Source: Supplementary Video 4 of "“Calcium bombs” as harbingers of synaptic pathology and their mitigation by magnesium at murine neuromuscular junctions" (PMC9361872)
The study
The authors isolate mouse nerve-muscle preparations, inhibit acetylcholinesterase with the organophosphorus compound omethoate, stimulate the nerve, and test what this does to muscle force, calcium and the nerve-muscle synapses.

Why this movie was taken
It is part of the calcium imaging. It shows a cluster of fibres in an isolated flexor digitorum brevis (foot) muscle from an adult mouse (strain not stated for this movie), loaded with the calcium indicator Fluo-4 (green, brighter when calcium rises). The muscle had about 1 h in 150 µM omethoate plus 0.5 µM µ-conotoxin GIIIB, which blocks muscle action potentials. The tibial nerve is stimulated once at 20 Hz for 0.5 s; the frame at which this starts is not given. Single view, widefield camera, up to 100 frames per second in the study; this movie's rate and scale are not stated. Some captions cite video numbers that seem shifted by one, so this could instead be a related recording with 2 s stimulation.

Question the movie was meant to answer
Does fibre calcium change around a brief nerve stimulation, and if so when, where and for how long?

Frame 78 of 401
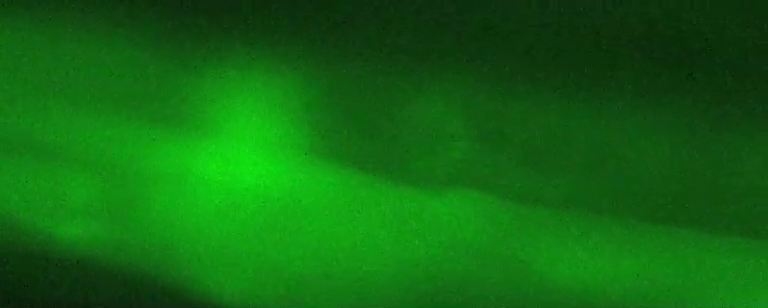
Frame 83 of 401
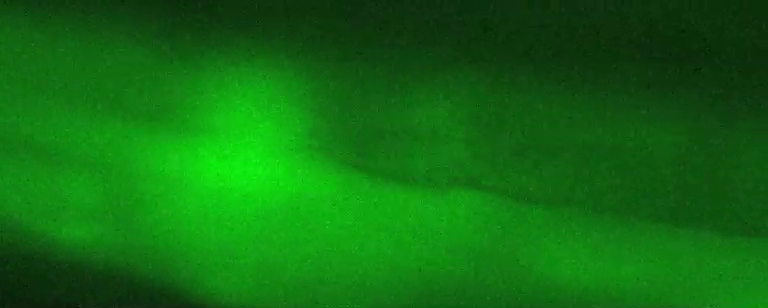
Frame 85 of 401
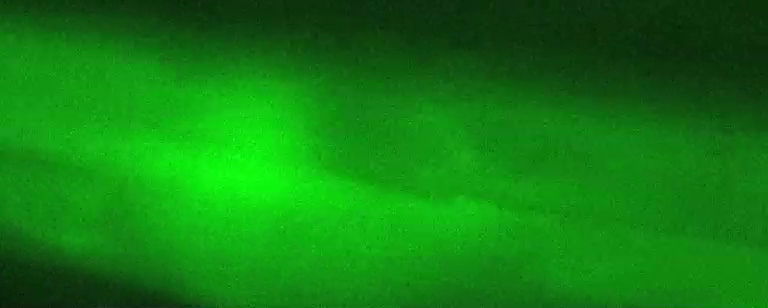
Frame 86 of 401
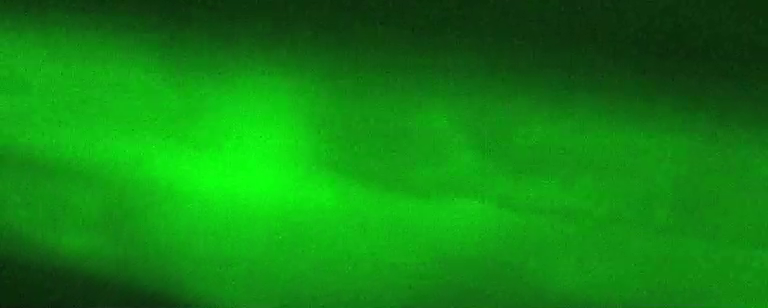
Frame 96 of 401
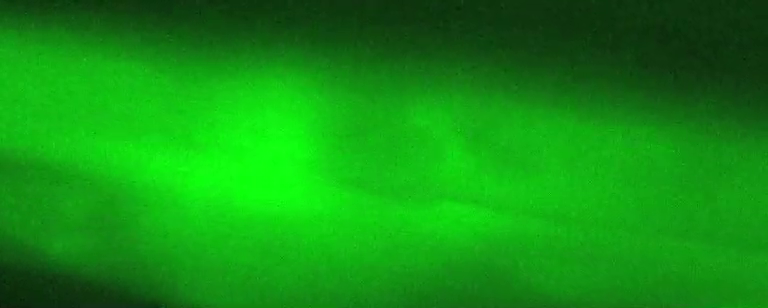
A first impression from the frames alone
Abrupt fibre-wide calcium release long after the train ended. Seen: the upper fibre is dim away from the focus at frame 83, rises on both sides in frame 84, and by frames 85 to 86 nearly loses its contrast with the lower fibre, which changes little. This is about 33 frames after the marker goes off. Established: diffusing calcium cannot cross this distance in a frame or two, so the trigger is probably electrical. Inference: residual endplate current may have summated past the threshold for T-tubule voltage sensors or unblocked sodium channels, a back-firing nerve terminal may have released again, or a giant quantal event may have occurred. A delayed all-or-none step on a smoothly growing focus is not what waning transmitter alone would predict.

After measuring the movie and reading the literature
Late, fibre-wide calcium jump after nerve stimulation ends
In one recording, a poisoned muscle fibre that had barely responded during a short burst of nerve stimulation lit up with calcium along its whole visible length within about 60 milliseconds, some two thirds of a second after the burst ended, while its neighbour changed little.

The cause of this event cannot be tested from the files: no voltage, nerve record or blocker exists, and it is one event in 1 of 2 visible fibres, in 1 of 5 calcium movies measured.

What is seen is firm. When nerve stimulation starts, the lower fibre brightens along its length within about one frame. The upper fibre barely responds; its far right gains about 5 grey levels and stays flat. After the train a focus grows in the upper fibre from about frame 50 to 83 while its flanks hardly change. Then, over frames 84 to 86, the upper fibre rises by roughly half to two thirds on both sides of the focus, with little change in lower fibre or background. At the published 50 frames per second this takes 52-65 ms and starts about 0.65 s after the train. Half-rise times in 12 windows lie within 8 ms. The bundle shifts by about 7 pixels, as expected if the fibre contracts, but sideways movement cannot make the brightness.

The first reader's inference, that diffusing calcium is too slow and an electrical trigger likely, is supported but unproven. FDB fibres are described as isopotential (PMC9826304), so endplate depolarisation alone could reach this field; unblocked sodium channels are not required. I favour late transmitter action at this endplate, at about 55%. Two measurements weaken sharper claims. The fibre responded little during the train, so a large residue of transmitter is not obvious. And although the step is slower than the train onset in the lower fibre and in Video 3, onsets in Videos 5 and 7 are about as slow, so the rise time cannot distinguish a burst from a single impulse. A focus that depolarises its own fibre remains possible.

The detector found no delayed step in 0 of 4 other calcium movies, although it found each train onset. Three of these are partly saturated and use longer trains, so this is weak evidence of absence.

The authors already plot this event: Fig. 5B has the steep kink, called a regenerative 'calcium bomb', with localised calcium-induced release as the proposed cause and asynchronous release among the alternatives. The nearest other opened paper, PMC9826304, reports giant spontaneous potentials and prolonged endplate calcium in the same muscle with another enzyme blocker. What remains is a narrower description: slow focal growth and a near-simultaneous step are separate phases in this fibre, and its neighbour does not share the step. That fits poorly with a purely local release wave, but one fibre cannot establish a rule.

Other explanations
1. Focal calcium rise itself depolarising the fibre, which then releases everywhere, about 15%: fits focus first (from about frame 50), step second; no voltage data.
2. Calcium-induced release spreading as a wave, the paper's local CICR idea, about 10%: the focus and the early central rise fit; half-rise times within 8 ms over most of the field do not. CICR could still build the focus or amplify the step. The small leftward lag is compatible with some spread, or with motion.
3. Muscle action potential through incompletely blocked sodium channels, about 12%: fits the all-or-none look; a slow rise argues only weakly against it, given slow onsets in Videos 5 and 7.
4. Unmarked second stimulus, about 5%: no marker and no comparable jump in the lower fibre, but no log, and that fibre was already active.
5. Movement, focus, lamp or display change, about 3%: sideways shift excluded, and neither background nor lower fibre scales with it; minor focus change possible.

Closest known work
Nearest: PMC9361872 (source, opened). Same event, pooled in Fig. 5B and called a regenerative calcium bomb. Left as new: separating slow focal growth from a near-simultaneous step along one fibre, and the quiet neighbour.
PMC9826304 (opened, passages; same group, donepezil, mouse FDB): prolonged endplate calcium after trains, more giant miniature potentials, some above 10 mV and judged able to reach action potential threshold, spontaneous twitching, FDB called isopotential. Differs: another drug, and no delayed fibre-wide calcium jump in passages read.
Chang and Hong 1986 (asynchronous release) and Hong and Chang 1993 (aftercontractions) are known only as citations, not opened. Nine literature searches found nothing closer in the open corpus.

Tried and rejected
In-plane motion (real, cannot make the brightness). Lamp or gain change. Calcium wave along the whole fibre: no front. Third fibre at lower left: read as a moving edge, not proven. Second case in the lower fibre at frames 40-42, during the train: a smaller step of about 5 to 15 grey levels that coincides with movement, so not counted. Rise time as proof of a burst: rejected after Videos 5 and 7 gave similarly slow train onsets. Registration across long gaps had low correlation and was replaced by consecutive frames, where the step frames still correlate at only 0.70-0.74.

